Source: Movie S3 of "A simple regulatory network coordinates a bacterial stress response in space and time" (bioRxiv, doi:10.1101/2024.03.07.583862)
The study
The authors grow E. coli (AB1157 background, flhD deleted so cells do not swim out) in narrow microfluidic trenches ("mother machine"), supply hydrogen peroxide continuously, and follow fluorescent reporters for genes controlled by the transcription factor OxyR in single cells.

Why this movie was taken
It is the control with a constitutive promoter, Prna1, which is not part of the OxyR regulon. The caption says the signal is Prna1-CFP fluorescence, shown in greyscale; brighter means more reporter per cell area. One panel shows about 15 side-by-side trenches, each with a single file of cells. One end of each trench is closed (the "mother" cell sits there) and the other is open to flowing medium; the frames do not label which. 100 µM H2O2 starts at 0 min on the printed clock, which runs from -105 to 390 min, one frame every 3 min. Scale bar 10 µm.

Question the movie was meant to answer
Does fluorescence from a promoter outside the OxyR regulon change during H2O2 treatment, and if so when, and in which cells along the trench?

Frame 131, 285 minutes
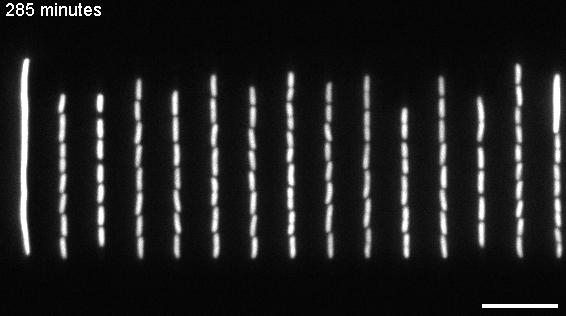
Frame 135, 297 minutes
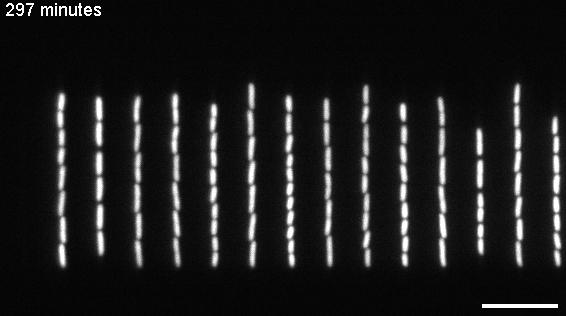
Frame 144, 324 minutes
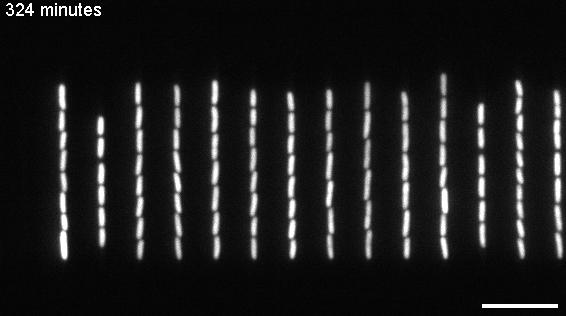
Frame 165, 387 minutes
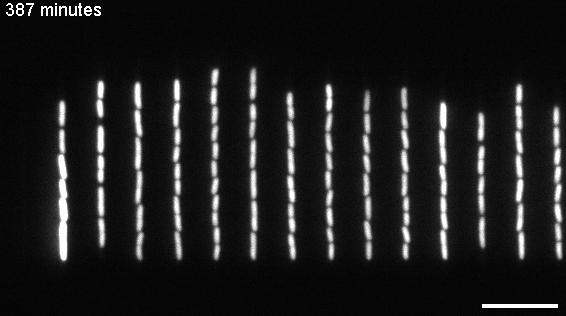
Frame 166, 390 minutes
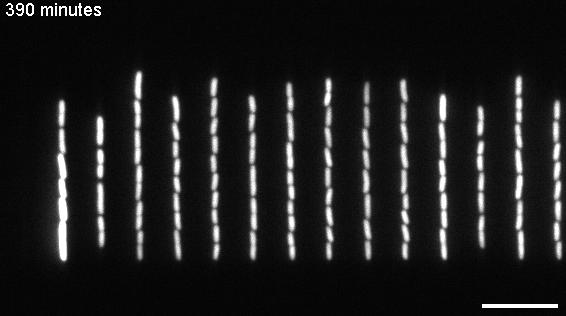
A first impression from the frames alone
A block of slow, wide, bright relatives spreads outward from one mother. Seen: the mother brightens first. Her neighbours then join until about four consecutive cells are bright and visibly wider, while the outer relatives stay ordinary, with a fairly sharp border between them. Between about 333 and 387 min that border moves outward by a few micrometres, as cells carried along the trench would, and the file's earlier tilt (dim at the closed end) reverses. The mother doubles in roughly two hours. Inference: this looks like a change that arose in or near the mother and passed to later relatives. It could be a mutation whose effect emerges as old product dilutes, an envelope or rod-shape defect, reporter amplification, or damage kept at the old pole. Some cells seem to brighten in place, so a local trench effect remains possible.

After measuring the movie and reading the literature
One mother's descendants slow down and turn bright
In one trench, about four and a half hours into peroxide treatment, a mother cell and all of her later descendants slowed their growth and turned bright while their close cousins did not; most of their apparent widening comes from overexposure, and the cause is unknown.

Limits first. This is one clone in one of about 15 files, with no sequencing, no untreated movie and only two divisions of follow-up. No independent repeat was found in five other movies.

What is seen is clear. The mother of the second file divides at 255-261 min into M, at the closed end, and D. Both brighten from about 276-285 min. D yields D1 and D2, and D1 yields two more, so bright cells go from two to four by division alone; 4 of 4 descend from one mother and no outsider joins. The outer neighbours descend from the mother's previous daughter and stay ordinary. The border is carried outward with the cells, so the first reader's inheritance idea holds while 'neighbours join' does not.

Growth changes too. In 9 of 9 earlier fitted cycles the mother doubled in 39-50 min. M then takes 60, about 90 and over 130 min; the D branch goes from 48 to about 80. Two measured cousins take 43 and 39 min, which argues against a local trench fault.

The doubled width is mainly saturation. Movie S1's PhemH panel is the same field and is unsaturated in the block: 5.4-5.8 px against 5.32 +/- 0.25 in 1,008 cells. M is still about 8% wider than its own earlier baseline, so slight real widening is possible.

Why they brighten is inferred. Constant production with the measured growth predicts a twofold rise in M. PhemH in M fits (1.8-2x), but the constitutive signal (2.4-4x by imperfect methods) and D2's PhemH exceed prediction. Dilution is therefore the likely main part, not the whole. Movie S2 also warns against a simple rule: one slow mother there does not brighten, and one bright closed-end block fades with mostly normal growth, although its reporter is peroxide-repressed.

What started the slowing is untested. Inherited damage or a stress state, and a new mutation acting with delay, both fit; damage at the old pole alone fits poorly.

The preprint gives the accumulation mechanism but only population Prna1 means to about 250 min; Figs 6, 7 and S1 do not show the clone. The nearest paper opened, PMC10935545, reports multi-generation reporter memory, dilution by growth and peroxide-induced mismatches in the same device. New here is one sharply bounded slow clone followed in two channels: a new case of a known kind.

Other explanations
1) Local trench effect: against, touching cousins double in 39-43 min (2 of 2) and the border travels with the cells. 0.04.
2) Saturation or display: explains most of the apparent widening; does not explain slower growth or the unsaturated PhemH rise. As the whole finding 0.03.
3) Old-pole damage alone: for, M (old pole) slows first; against, D2 (99 min) and the whole D branch slow too. 0.1. Damage shared through the cytoplasm is part of the non-genetic option.
4) Reporter gene or plasmid amplification as primary cause: for, D2's PhemH excess and the Prna1 excess over prediction; against, the two reporters rise by different factors in M and D2. 0.1; untested.
5) Rod-shape or envelope mutant: for, M about 8% wider than its own baseline; against, widths stay within the population range. 0.05.
6) Reversible expression fluctuation: for, the fading block in Movie S2 x=141; against, there growth is mostly normal and here it slows progressively. 0.1 as the whole finding.
7) Peroxide-specific OxyR induction: for, D2; against as sole cause, the Prna1 rise in all members. 0.05.
(Rivals overlap; not meant to sum to one.)

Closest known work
NEAREST OPENED: PMC10935545 (Cell Reports 2023, same group and device; opened). Same: peroxide-treated trenches; reporter protein stable and diluted by growth, with decay tracking growth rate; sister and cousin intensities correlated, so stress-response memory can last generations; peroxide causes a burst of mismatches; mothers that stop growing for hours are dead. Differs: that memory is a correlation in PgrxA level among cells, overwritten by position. Left as new: one late-arising clone with progressive slowing in both branches, a sharp genealogical border and two reporters. The source preprint (opened) gives the accumulation mechanism at population level.
Search abstracts only, not opened: PMC11098108 (deleterious deletions slow growth and speed aging), PMC7932692 (sisters' growth traits are inherited and diverge), PMC4557116 (slow cells show DNA damage response), PMC5785507 (pSC101 copy-number mutations), PMC12802146 (old-pole aggregates). From memory and not found by search: mother-machine studies following growth defects from spontaneous mutations.

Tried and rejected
Width from clipped Movie S3 pixels: fitted radius scatters by 1 px above 2x gain. Segmentation of the block after f160: merges cells. Tracker cousin lengths after about f147: extrapolated; replaced by two cousin cells. Movie S2 edge block and x=141 as repeats: growth mostly normal, one clipped, one fades. Movie S2 x=179: slow, not bright. Movie S4 bottom file 6: bright non-growing cells separated by dim ones. Isolated bright cell in this movie at x about 442: carried outward without an expanding block; its growth was judged by eye only.

